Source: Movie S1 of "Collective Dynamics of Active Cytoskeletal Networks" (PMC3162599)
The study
The authors mix purified actin filaments, the crosslinker fascin and myosin-II motor filaments in a sealed chamber, without cells, and test how motors and crosslinkers together set the structure and movement of the network.

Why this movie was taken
It is the basic recording at 0.1 mM ATP, with 1 µM actin, 1 µM fascin and 0.1 µM myosin. Actin and myosin are from rabbit skeletal muscle; fascin is recombinant human. Only actin is labelled (Alexa Fluor 555), so bright structures are actin-containing. The film opens with a title card bearing a colour image, apparently a time overlay (red early, blue late). Then the upper panel shows grey fluorescence with arrows for the movement of individual points, averaged over three frames and drawn 20 times longer. Arrows are red, or green at times the authors' measure classes as collective. The lower panel plots that measure, the averaged squared velocity cross-correlation; the black line is the 0.15 cutoff. The time axis runs from 100 to 120 min, probably counted from the start of polymerization. Images were captured at 0.84 frames/s. Scale bar 100 µm.

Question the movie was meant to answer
How do the individual structures move over time, and is there any relation between the movements of different structures?

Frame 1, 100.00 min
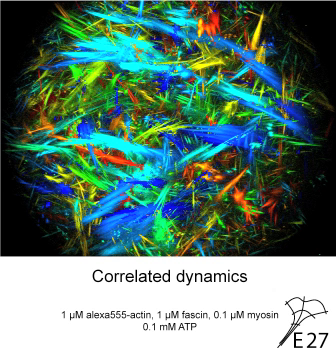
This is a cell-free contractile network with three working parts: actin filaments, fascin that binds them into stiff bundles, and bipolar myosin-II filaments whose heads can pull neighbouring bundles past one another. In other work, fascin bundles consist of parallel filaments of one polarity, which myosin-II then gathers into clusters (PMC3388086), so sustained pulling is expected mainly where bundles of different orientation or polarity meet. At 0.1 mM ATP, well below typical cellular levels, myosin heads wait longer for ATP before detaching, so motor filaments should hold on longer, both pulling and crosslinking. The experiment asks how individual structures move under this balance of force and connection, and whether one structure's movement is linked to another's.

Actin here forms bundles and clusters: thin needles point in many directions, and some gather into spiky, star-like aggregates. The title card overlays the whole recording rather than showing the state at 100 min, and its time code runs from blue (early) to red (late). The broadest, brush-like streaks belong mostly to the early minutes; they are long bundles swept along and across their own axes in limited periods, while many small needles left little trail. Myosin pulling is the likely driver, though drift could also produce parallel streaks. The overlay alone cannot establish mechanical coupling; the velocity arrows and correlation trace will test for coordinated movement.

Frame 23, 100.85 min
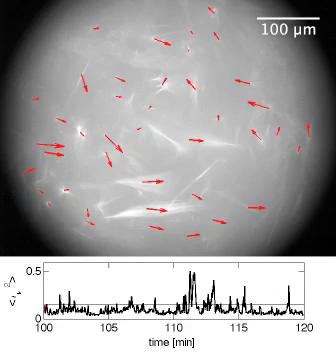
The network is moving in local groups, but not yet as one connected whole. The marker on the trace puts this first fluorescence view close to 100 min, so its difference from the title card is not growth or disassembly. Actin forms thick, frayed bundles, some more than 100 µm long, among thin needles and small asters; the haze probably includes out-of-focus and unbundled actin.

Several lower structures, including two thick bundles, move the same way, roughly along their long axes, while some toward the right edge move upward or back toward the centre. These opposing directions rule out simple stage drift, though circulating fluid remains possible. Myosin probably pulls through local crosslinked links that carry neighbours along, without enough connections to transmit force everywhere. Red arrows agree: motion is not classed as collective here. The full trace shows mostly low correlation broken by brief peaks, the largest near 111–112 min, suggesting that long-range coupling is intermittent.

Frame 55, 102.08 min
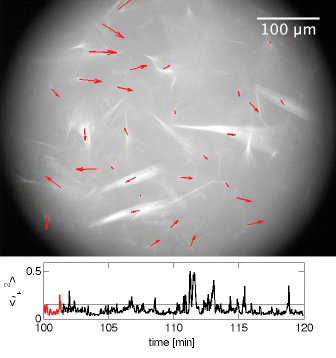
The network keeps rearranging through brief local pulls that change direction. The two thick lower bundles first moved together along their axes, soon slid back the other way, and have since swung into a shared tilt, now moving only slightly. A reversal this quick argues against steady drift and suggests a tug-of-war, probably with some myosin or fascin contacts letting go while others take the load; shared fluid motion is still possible.

A thin needle beside the lowest bundle has swung almost into line with it and now bends near its far tip, probably because it is attached and under uneven load. The central-right bundle has lengthened by tens of micrometres, far too fast for polymerization at 1 µM actin, so bundles probably slid, merged or tilted into focus.

Near the top, several neighbours move together while structures lower down move oppositely. The trace has just passed its first clear peak above the cutoff, yet the arrows are red: wider coordination lasted only seconds.

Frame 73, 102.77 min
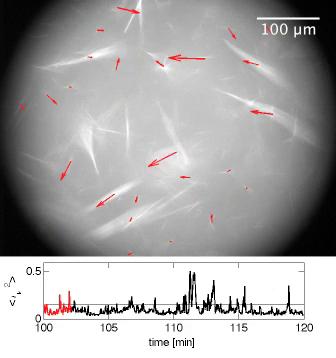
Further brief spells of coordination have come and gone. The two right-hand bundles were moved strongly one after the other: the upper one first slid up and inward, largely along its own axis, by tens of micrometres over about half a minute; then the central-right one jumped outward and up and swung into the same tilt, shifting tens of micrometres within about 10 s and carrying a small side aster. That jump seems too fast for simple myosin sliding at 0.1 mM ATP. Probably a loaded contact gave way and other links pulled the freed bundle across, although fluid flow or tilting through focus could contribute.

The arrows then turned green for a moment although most were short: the measure reports how well movements line up along one axis, not how fast they are. They are red again as both right-hand bundles move inward, so force apparently spread widely but the links did not hold.

Local remodelling continued meanwhile. The left aster drew into a tapered spear, with a thin strand reaching the neighbouring needle. The upper of the two lower bundles slid along its axis, while its neighbour splayed into diverging needles, suggesting that fascin-bundled actin can also be pulled apart.

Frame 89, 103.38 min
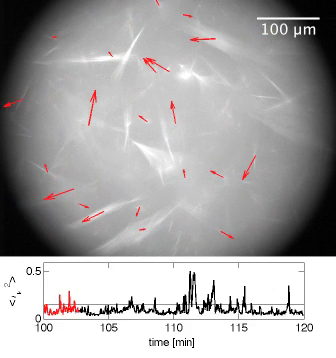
Coordination returned only briefly, and the system has gone back to making and losing local contacts. During that spell, most lower structures moved down and rightward while the right-hand bundles moved nearly the opposite way. Because the correlation is squared, such opposed motion along one axis still counts, so two sides pulled toward each other could score as collective. The trace marker puts this small peak near 102.4 min, behind the label.

Near the top, a needle swung down across the end of the long bundle and has stayed crossed there, probably held by myosin or fascin. Beside the central bundle, a hazy patch sharpened into a tapered fan that still meets the bundle's lower end; it probably rotated into focus, perhaps compacting as well. The left spear faded within about 20 s, more likely leaving the focal plane than depolymerizing, while its side strand still faintly reaches the neighbouring needle. The central-right bundle also blurred and spread, so its links were probably lost or it tilted away.

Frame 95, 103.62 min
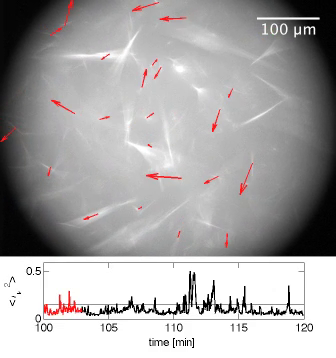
The network is making and breaking contacts locally at the same time, without wider coordination. The bright aster in the upper centre has been pulled into two: its right-hand lobe moved downward while the main body shifted slightly up and left, widening their separation from about 30 to nearly 50 µm. Opposing motor pulls probably overcame a weak junction, although a connecting strand could remain out of focus.

Nearby, the tapered fan shifted about 10 µm toward the neighbouring needle until its tip met the needle's lower end. They now form a kinked joint, probably held by myosin or fascin, through which force could pass; overlap at different depths is still possible. The old spear's side strand is no longer visible. Toward the right edge, two needles still share a vertex while the lower one has swung and sharpened, as if hinged there.

Arrows point in mixed directions and the measure stays below the cutoff, so new links alone do not establish long-range coupling.

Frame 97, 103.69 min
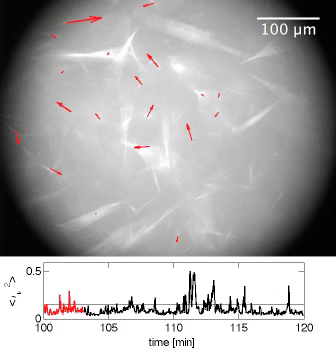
The network shows a brief partial sweep that loses its common direction within seconds. Most tracked points in the centre, lower and right parts first moved left or downward; arrows there are now shorter and point different ways, and the measure never crosses the cutoff. The long upper-left bundle barely shifted, so the whole field did not drift. Force probably passed through some local links, though local flow could do the same.

The two lower bundles slid down and left along their axes, the upper one's inner end by about 25 µm, and it now looks splayed, although frame blending may exaggerate this. At the upper right, the small fan's tip moved about 15 µm toward the end of the broad bundle, a possible new contact. The divided aster's parts drew slightly farther apart.

The fan's tip now passes the needle, which continues below it, so my end-to-end joint is better read as a crossing that may be sliding, or as overlap at different depths.

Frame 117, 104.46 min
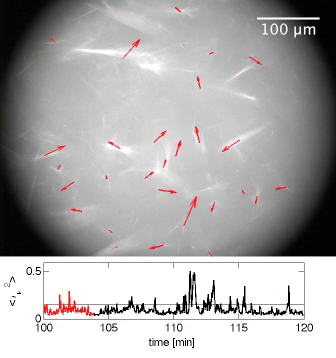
The network is joining structures in one place while losing contacts elsewhere, still without long-range coordination. The long upper-left bundle slid right along its axis by nearly 40 µm while the divided aster moved left to meet it; the needle crossed at the bundle's end collapsed into the junction, leaving one bright, continuous cluster. Myosin probably reeled the two together through thin connecting strands, with fascin helping to hold them. The approach averaged roughly 1-2 µm/s, plausible for direct myosin sliding, unlike the earlier throws.

Just above, the broad bundle slid the opposite way by tens of micrometres, leaving the small fan behind, so the possible contact I noted there did not last. These opposed movements argue against uniform drift, though not sheared flow.

Lower down, the tapered fan moved away from the central cluster, and toward the right edge the hinged pair apparently separated. Mixed arrows and a measure below the cutoff suggest that one merger can gather nearby actin without coupling the whole field.

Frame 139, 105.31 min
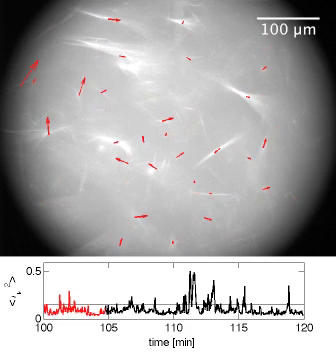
The network is strengthening some contacts and dropping others, still without wider coordination. The cluster formed by the recent merger held: the long bundle and the aster remnant moved left together by about 30 µm, as expected if their junction carries load. Meanwhile the bundle's shaft splayed into several needles, so its internal links seem weaker than that junction.

Toward the upper right, two separate needles drew together into a bright V, then within roughly 10 s became one elongated bundle. Myosin probably pulled them into contact and fascin could help align them, although the upper arm may instead have detached or left focus. Below, the central-right bundle slid inward along its axis by tens of micrometres, and a small cross-shaped aster gave way to a single straight needle.

At the left, a thin strand briefly bridged the needle cluster and the neighbouring aster, and both moved up and left, but a gap has reopened and the aster has a separate fragment beside it. Such short-lived bridges could explain local co-movement while the measure stays below the cutoff.

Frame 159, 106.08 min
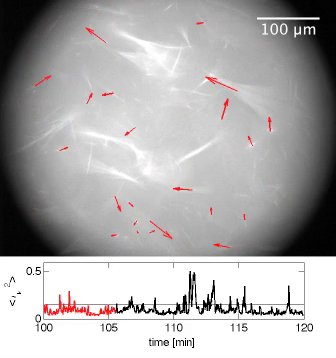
The network is linking into larger structures while opposite sides draw inward, still without classified collective motion. In the left-centre, the hooked bundle lengthened toward the small aster, which barely moved, and now meets it in a continuous bright arc. Its end advanced tens of micrometres in under a minute, so myosin probably slid its filaments or sub-bundles past one another, with fascin helping hold the new contact. A second bundle sharpened just below, probably rising into focus.

The merged upper-left cluster did not move as one piece: its lower lobe kept its outer tip in place and stretched rightward, while the long bundle's outer end drew inward by tens of micrometres within about 10 s, leaving a short remnant that soon vanished. The bundle probably slid or parted under load, although tilt could add. The cluster now forms a web with another bundle and a side needle, so it probably shares load with several partners. From the other side, the central-right bundle slid left by about 30 µm. The left aster became a tapered spray with its tip displaced inward.

Farther up on the right, the bundle formed from the V moved inward and met a short needle but became broad and dim, so its zippering may not have lasted, or it tilted. Such convergence suggests local contraction, though sheared flow remains possible.

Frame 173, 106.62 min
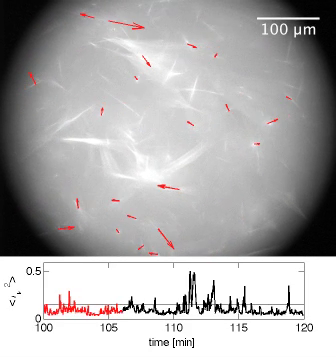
The network is gathering several bundles into one hub, with no more than a momentary flicker of classified collective motion. The central-right bundle slid inward along its axis by about 25-30 µm until its lower end met the left-centre aster, while the second bundle's tip advanced from the other side. The aster shifted only slightly and brightened where they converge, so it probably acts as a meeting point where myosin reels actin in and fascin helps hold it, though overlap in depth adds brightness.

Not everything was drawn in: the hooked bundle's outer end straightened and slid outward by about 30 µm, with its inner arc still attached. Filaments or sub-bundles probably slid apart, paying out length without losing the junction.

Farther right, the broad bundle from the V faded within about 20 s, probably leaving focus, while the short needle it met swung upright across another needle. Several upper structures briefly moved down and rightward together before their arrows shortened, and the flicker had mostly short arrows, suggesting that the growing local links do not yet carry force across the field.

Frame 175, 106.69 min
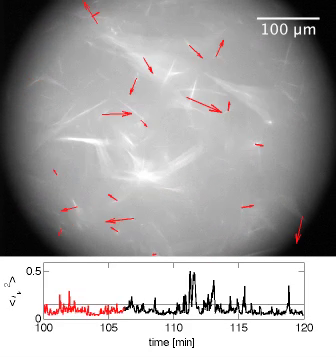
The new hub is holding while the surrounding network keeps rearranging, without classified collective motion. Over about 4 s, the hub shifted left by several micrometres and the hooked bundle slid the same way by roughly 10-15 µm, as expected if they share load. A thin side needle moved about 15 µm toward the hub early in the interval and now ends beside it. At roughly 4 µm/s that is probably faster than simple myosin sliding at 0.1 mM ATP, so recoil after a lost contact or local flow may have helped.

Above the hooked bundle, another needle's tip advanced right by more than 20 µm, opposite to the hub. Farther right, a broad bundle over 100 µm long appeared within seconds, too fast for assembly; its bright tip was visible first, so the shaft probably tilted into focus. It may be the faded V bundle returning. The upper-left web narrowed and dimmed. Arrows remain mixed, and the trace marker, near 106.2 min, still precedes the next peak.

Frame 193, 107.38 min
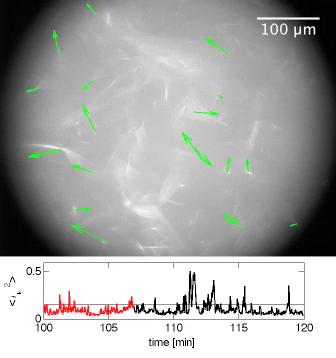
The network has entered a spell of collective motion just as its new hub comes apart. The hub first drifted left, then moved downward by roughly 35-40 µm in about 20 s, while its compact core spread into a small bright point and a broad fan. The hooked bundle slid outward to the left by tens of micrometres and its inner arc faded. The tapered bundle above blurred and was left behind, and a gap opened beside the broad right arm. Myosin pulling toward different partners probably overcame the fascin and motor contacts at the hub, although a faint strand still seems to reach upward from it.

Many structures across the field briefly moved left or downward together. Most are now aligned along a roughly upper-left to lower-right axis, some in opposite directions, which the squared measure can still score as collective. The trace has just passed its peak, so wide coupling need not mean a stable hub: force released there may have spread through remaining links, though flow could contribute.

The long bundle that had suddenly appeared on the right faded within about 15-20 s, supporting tilt through focus.

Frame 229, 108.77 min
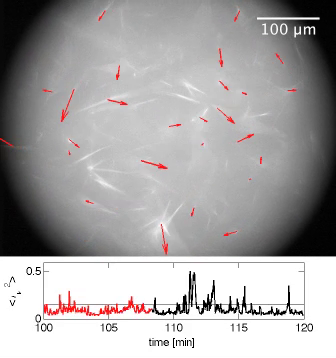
The old hub has split into two moving centres, as a new junction formed and then failed. The bright point left from the hub recoiled up and left by about 35 µm in 14 s, while its fan narrowed into a thick bundle whose far end met the broad right arm in a V, so part of the dispersed hub briefly relinked. The point then held nearly still until the V broke, and soon jumped another 30 µm or so in the same direction before slowing. This stop-and-go motion fits myosin pulling against fascin or motor contacts that hold and then yield, although flow could contribute.

Once freed, the right arm gathered with needles below it into a spiky aster, while the hooked bundle slid outward almost out of view. Long upper bundles sharpened into an arc, probably rising into focus.

The arrows turned green briefly around the V's rupture, but most were short. They are red and mixed again, so local failure may pass force outward without sustaining wider coupling.

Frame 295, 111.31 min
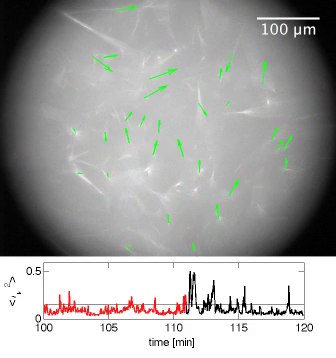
The network has begun to coordinate repeatedly after a long stretch of local rearrangement. A brief collective spell near the start sent most structures right or down and right; about a minute and a half of unclassified motion followed. Then, for nearly 20 s, many upper structures moved left together, and two shorter spells came after. The spiky lower aster moved toward the field's edge and lost its shape within about a minute, so that gathering was transient. The left centre lasted: its bright point crept roughly 35 µm outward over the whole interval while keeping an attached bundle, much slower than its earlier jumps, as if myosin were working against contacts that held.

During the leftward sweep, a small bright point near the upper left swelled into a bright cluster, and within about 15 s it opened into a loop of fine strands. This suggests local contraction followed by splaying, though tilting through focus also contributes. The long upper-left bundle appeared, dimmed and brightened again.

Now many central and right-hand structures move upward together, while the left centre barely moves. The trace marker is still at a small peak, with the largest just ahead. Probably enough links connect the clusters to transmit a local pull or rupture widely, but shared flow could look similar.

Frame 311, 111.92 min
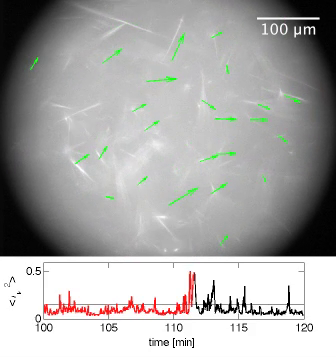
The network has now entered its strongest collective movement, after a lapse of several seconds in which motion became mixed and unclassified. The main burst carried most tracked structures upward or up and right. Directions then fanned apart, and most now point right, including at the left centre, while some near the right edge turn downward.

A left-hand cluster moved about 25-30 µm up and left, while the bright right-hand cluster moved about 25 µm up and right, so they separated. This was not simple gathering toward one centre: myosin probably loaded a connected web until contacts yielded and recoil spread through other links, though swirling flow remains possible.

Below, a faint three-armed web with inward-curving edges, suggestive of tension, dissolved as the burst began. A V-shaped junction then appeared nearby and changed orientation within seconds, probably partly by rotating through focus. The two highest peaks suggest repeated loading and release.

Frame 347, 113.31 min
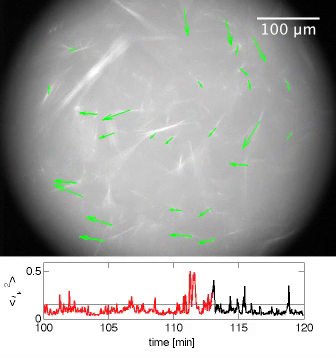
The network's strongest burst has ended, and after a brief lull collective movement has returned in a swirling form. Structures first kept moving quickly but in diverging directions, below the cutoff; they then slowed before coordination climbed toward the third-highest peak. Now right-hand structures move downward while those below and at the left centre move left. That curved pattern makes shared flow more plausible than before. Rigid rotation does not fit: the central bundle swung flatter while the thick upper-left bundle steepened, turning the opposite way.

The left-hand bright point crept about 30 µm upward in a minute. A strand with small bright beads briefly joined it to a lower aster more than 100 µm away, then thinned and vanished. Myosin probably loaded this long-range link until its contacts slipped, though it may have left focus.

The thick bundle sharpened from broad haze to about 150 µm long, so it probably rose into focus, with some compaction possible.

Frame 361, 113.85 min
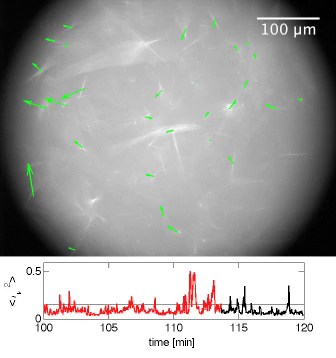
The network's wide coordination is breaking up into flickers around the cutoff, while motion continues as a clockwise circulation. Early on, left-hand structures move up, upper ones right and right-hand ones down. Such a swirl contains perpendicular directions, so the squared measure can miss it. The thick upper-left bundle, which I had seen steepening, has reversed and swung clockwise by roughly 25°, strengthening the case for shared flow, possibly driven by network contraction elsewhere.

Flow alone does not easily explain the local remodelling. As the thick bundle shifted right, its upper end met a descending needle and became a bright, spiky junction, while its other end frayed into a dim fan. Myosin was probably loading the new contact as fascin links failed elsewhere, although tilt may add to the fading.

The central bundle slid right and lengthened, while the left-hand bright point and its neighbours moved outward by tens of micrometres. These opposed displacements suggest weak coupling across the gap. The latest collective spell is mostly short movements, so it reflects correlated direction rather than a strong burst.

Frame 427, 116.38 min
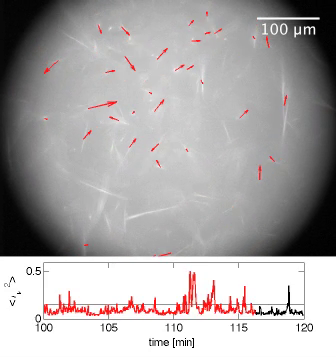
The network has passed through several more short spells of coordination and is now back to unclassified motion, so wide coupling kept re-forming. The trace crossed the cutoff repeatedly, most strongly near 115.4 min. Around that peak, structures in the centre and left moved mainly downward; within about half a minute, a curved band through the left centre moved upward and left instead. Now many structures move up and right, while others oppose them. The clockwise circulation I described therefore did not persist. Myosin pulling, followed by slipping contacts and recoil, could produce such reversals, but an unsteady flow driven by contraction could too.

The bundles themselves turned over just as quickly. The two thick landmark bundles are no longer recognisable. At the lower left, strands and bundles drew into a large bright aster that lasted more than a minute before opening into crossing needles. Near the upper right, needles gathered into spiky, aster-like groups, and only two nearly parallel needles now remain there. Probably motors and fascin formed junctions that soon failed. A bundle over 100 µm long appeared toward the right edge within about 25 s, more likely tilting into focus than assembling.

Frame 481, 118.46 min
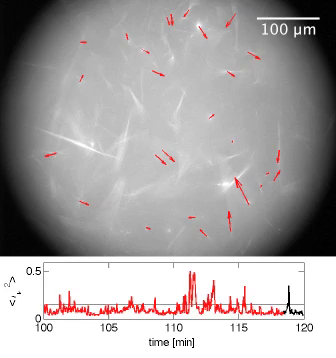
The network has spent two minutes rebuilding locally, with the measure staying below the cutoff, and now holds larger structures again. At the left, thin strands gathered around a small aster at the edge, then a thick bundle took shape there and sharpened to nearly 140 µm. In the last 20 s its inner end advanced by 35-40 µm and met the foot of a steep needle, while its outer end shifted less. Myosin probably slid sub-bundles outward until they met the needle, with fascin helping hold the V, though tilt could add apparent length.

Other contacts were shorter-lived: lower bundles crossed into a junction and disappeared within about a minute. Toward the lower right, a bright cluster formed and now trails a long arm.

Many upper structures move down and rightward while several lower-right ones move up and left, suggesting convergence. The trace is just before its last high peak, so these links may be loading the network, but this frame alone cannot separate that from flow.

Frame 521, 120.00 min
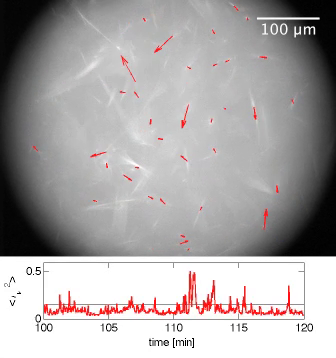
The network's last wide coordination lasted only seconds, and the film ends with local turnover and mostly short movements. My reading of convergence was at best momentary: the lower-right cluster reversed and travelled about 30 µm down and right in 16 s, and during the burst most structures moved the same way. Soon afterward many upper structures moved up and left, perhaps recoiling, while the cluster split into two bright parts and faded. Myosin probably pulled it through links that then failed, though flow and loss of focus could contribute.

The left bundle slid inward by about 50 µm, bent, and kept a junction with a steep strand for about a minute before both splayed and dimmed. Contacts can therefore outlast a collective burst. Across the film, movements are related only intermittently: motors and fascin probably build links that briefly carry force over long distances, then break and re-form, with no lasting contraction into one mass.

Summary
Myosin-II filaments pull on fascin-bundled actin, and the network keeps joining and tearing without settling. At 0.1 mM ATP, motors probably also act as lasting crosslinks. Times here follow the trace.

Around 103 min, bundles and asters moved in mixed directions, making and dropping contacts within seconds. By about 106 min several bundles had converged on one left-centre hub, probably reeled in by myosin and held by fascin, yet motion stayed uncoordinated. The hub came apart around the 106.8 min correlation peak, partly relinked, and failed again near 107.6 min. From about 110.2 to 116 min collective spells became frequent. The strongest came as two peaks near 111.3 and 111.6 min, when most tracked structures moved together; the longest, about 50 s leading up to and past the 113 min peak, took the form of a swirl. Shorter spells followed near 114.4, 115, 115.4 and 118.8 min. The film ends with dispersed bundles and mostly short movements, so 20 minutes of activity produced no contraction into one mass, as in the dynamic steady state reported for dilute actin-fascin-myosin networks (PMC3388086). Some appearances and losses were probably bundles tilting through focus.

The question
Individual structures move in stops, jumps and reversals: they slide along their axes, swing, merge and split. Their movements are related only intermittently. Neighbours often move together, but field-wide correlation exceeds the cutoff in only about a fifth of the recording, in spells of seconds to tens of seconds. The frame labelled 111.92 min shows this best, with most arrows pointing rightward or up and right; those labelled 103.62, 106.62 and 120.00 min show mixed motion.

The movie answers clearly that structures move intermittently and sometimes together. It answers only partly why: force through motor-fascin links is likely, but contraction-driven flow is not excluded, and the links and motors are unlabelled. The paper's companion movies help. Without ATP, clusters stay small and barely move, so the large motions depend on active motors rather than drift. At high ATP, large clusters form and reorganize, but the authors report no collective phases, as expected if long-lived motor attachment supports the coupling.

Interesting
1. The conspicuous hub coincided with low correlation while it assembled, whereas the strongest burst came when visible structures were small and scattered. Faint or out-of-focus strands, or fluid, may carry long-range coupling. The contrast is fairly sure for this film, the cause unsure. Volume imaging with passive tracer beads would separate links from flow.

2. The left-centre bright point jumped about 35 µm in 14 s near 107 min, but later crept a similar distance over more than two minutes. This could mean recoil after rupture versus motors working against holding contacts. I am moderately confident. Cutting strands by laser and varying ATP or fascin would test it.

3. Collective spells come in clusters: motion was classed as collective for nearly half the time between about 110 and 116 min, against about a tenth before and none for more than two minutes after. One failure may shift load and trigger the next. This is tentative, with few events in one film. Waiting-time statistics from many recordings, plus labelled myosin and fascin, could test it.

